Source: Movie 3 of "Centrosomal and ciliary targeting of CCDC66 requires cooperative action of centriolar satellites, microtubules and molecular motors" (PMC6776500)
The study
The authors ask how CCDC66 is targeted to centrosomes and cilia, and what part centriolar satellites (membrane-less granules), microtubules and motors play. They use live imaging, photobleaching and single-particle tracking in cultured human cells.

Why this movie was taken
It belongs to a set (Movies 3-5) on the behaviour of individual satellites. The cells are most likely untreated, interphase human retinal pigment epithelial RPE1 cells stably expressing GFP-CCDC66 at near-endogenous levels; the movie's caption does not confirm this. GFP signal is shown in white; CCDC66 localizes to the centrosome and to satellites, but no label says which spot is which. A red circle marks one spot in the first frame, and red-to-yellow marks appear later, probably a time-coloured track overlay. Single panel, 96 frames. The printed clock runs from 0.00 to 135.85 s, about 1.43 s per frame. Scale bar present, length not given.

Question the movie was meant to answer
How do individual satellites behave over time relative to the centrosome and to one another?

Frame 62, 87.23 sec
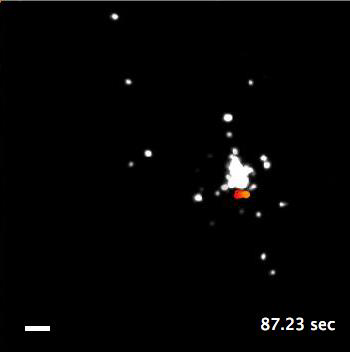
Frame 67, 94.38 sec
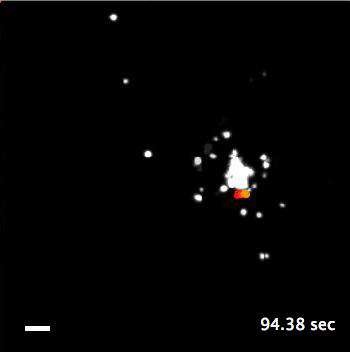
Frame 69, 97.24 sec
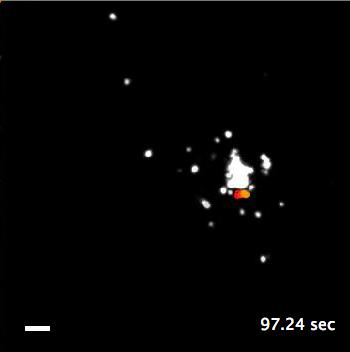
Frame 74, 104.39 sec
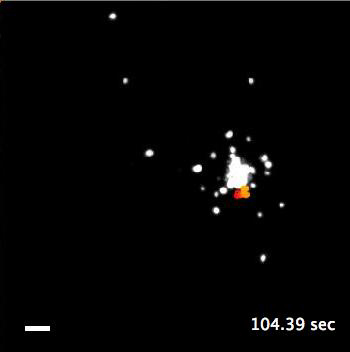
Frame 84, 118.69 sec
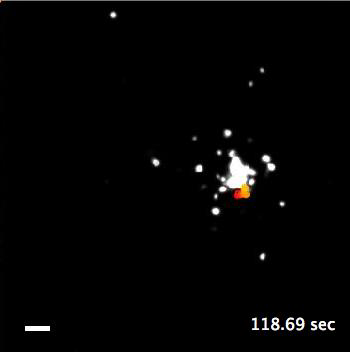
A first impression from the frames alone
Two satellites travel tangentially, one after the other, around the same flank. Seen: the row satellite escapes around the flank and stops; the bright satellite lower on that flank then leaves its place and continues in the same sense to beneath the mass. Established: dynein runs on a centrosome-anchored array should be mostly radial. Inference: they may use microtubules that bypass the centrosome, such as Golgi-derived or non-centrosomal ones. Alternatively, one microtubule sweeping or buckling sideways could drag attached satellites in succession, so the movement would not be motor walking at all. The relay timing favours considering the sweep.

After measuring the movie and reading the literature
Two protein granules skirt the centrosome in turn
In one cell, two bright protein granules beside the centrosome each made one short, fast, straight run past it instead of into it, the second starting as the first came to rest, but the runs point in very different directions and whether they are linked is untested.

Untested first: no microtubule channel or motor inhibition accompanies this movie, so what moved these satellites is inferred. Counts are one succession of two satellites in one cell.

The movements are real. The top satellite of the row (A) sits still to frame 63, creeps for two frames, leaps down the flank and rests by frame 68-69. A second bright satellite (B), fixed until frame 67, leaves at frame 68 and settles below the mass by frame 71, remaining to the end. With the 1.5 um bar, A covers 3.7 um with a peak of 1.26 um/s, B 1.3 um with 0.62 um/s. The mass centroid and neighbours hold still, so neither drift nor a splice explains it.

The geometry needs correcting. A does not curve around the flank: its path is a straight chord, its largest step half inward. B's run is nearly pure tangent. Each line misses the saturated mass by at least 1.4 um in projection. The directions differ by 86 degrees and B starts 1.2 um off A's line.

This favours two separate runs. Spots near both paths are found in place during or after the moves, against a sweep, although they blink and might be unattached. One curved rail would need an 86 degree bend within about 2 um.

The timing counts against my reading. Hops between resting places are rare: two supported in Movie 3 plus a shorter third near frame 82, and one unchecked candidate, with no pair, in Movie 4. Chance gives a pair this close roughly 8-25% of the time, before requiring the same flank and sense. I therefore put independent runs at 65%, not higher.

Bypassing runs themselves are ordinary. In Movie 2, 7 of 10 displaced persistent tracks are more tangential than radial and one is strongly radial; random directions would give about half, so no preference is claimed. In Movie 4, 2 of 6 flagged moves are clearly tangential and 3 mainly radial. Fig. 6e and Fig. S8e draw arcs beside the marked centrosome but score only distance to or from it. The text reports motor-like speeds and no long runs in nocodazole; my crude check of that movie, 2 of 31 tracks displaced, is inconclusive.

So: motion confirmed, bypassing geometry already plotted by the authors, non-centrosomal tracks plausible but unseen, sweep disfavoured but open, and the succession left as one unexplained coincidence or link. Labelled microtubules at faster frame rates would decide.

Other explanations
1. Both walk one curved rail or bundle hugging the flank, about 17%. For: same sense, similar final radius (about 43 px), back-to-back timing. Against: needs an 86 degree bend within roughly 2 um, and A stopped instead of following.
2. One microtubule sweeping or buckling sideways drags both, about 10%. For: sequential timing. Against: spots on that flank stay put. (212,155), 10 px inside A's line, is at its place in f64-65, f67-68, f71 and f74-75; (201.5,188.5), about 9 px from B's start, is back in place at f72 and f74; (228,134) stays, and (223,188) barely moves. Both first spots blink below threshold in some frames, and unattached spots could ignore a sweep, so it is not excluded.
3. Mistaken identity, splice, drift or ghost, about 5%. Against: A and B are seen together in f67 and f68, B is fixed before and after, neighbours are static. For: the hop finder, which uses only resting places, also allows B's old place to pair with A's new one; frame-by-frame positions reject that.
4. Remainder about 3%: other.
Not a rival to the motion but to its reading: curved centrosomal microtubules could give lines that miss the mass, so non-centrosomal origin is not shown. Also, a dim spot already lay at A's end point, (197.6,168.7) f64 and (199.3,168.0) f66, so A may have docked; clipped intensity cannot show fusion.

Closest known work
PMC6776500 (source, opened) is nearest: same cell line, and Fig. 6e already draws persistent tracks bypassing the centrosome. Left over: the back-to-back succession of A and B, one event.
PMC5219025 (review, excerpts opened): satellites constantly move around the centrosome; centrosome-directed part driven by dynein. No paired runs in passages read.
PMC3595297 (excerpts opened): satellites localize around the centrosome in a microtubule-dependent way; no live tracks in passages read.
PMC13015778 (excerpts opened): cargo moving with moving microtubules as a general idea, cites Kulic et al. 2008; not about satellites in passages read.
PMC9782006 (abstract opening only): Golgi-derived microtubules serve traffic.
Kulic 2008 and Kubo 1999 were not available under the ids tried.

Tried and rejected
Automatic linking of A with a 33 px gate jumped to the row neighbour at f66; A was relinked by hand from a check, with an approximate centre at f66 where it merges with the spot near (211,155). The burst detector with a 13 px gate cannot link A's leap; I added a resting-place hop finder: five candidate pairings in Movie 3, of which A and B are the two supported frame by frame; one candidate in Movie 4, not checked by eye. The first Movie 2 analysis used a wrong centrosome and bar and is discarded. A check used the right centrosome (316,213) but a wrong bar width (98 px; the Movie 6 bar measures 73 px, a check, and Movie 2's looks the same), so its micron and speed values are not used, only scale-free tangential fractions: 0.75, 0.70, 0.76, 0.38, 0.59, 0.70, 0.51, 0.76, 0.11, 0.77. About 0.5 is expected for random directions, so no preference is claimed. My earlier 30% chance estimate is replaced by 8-25%.

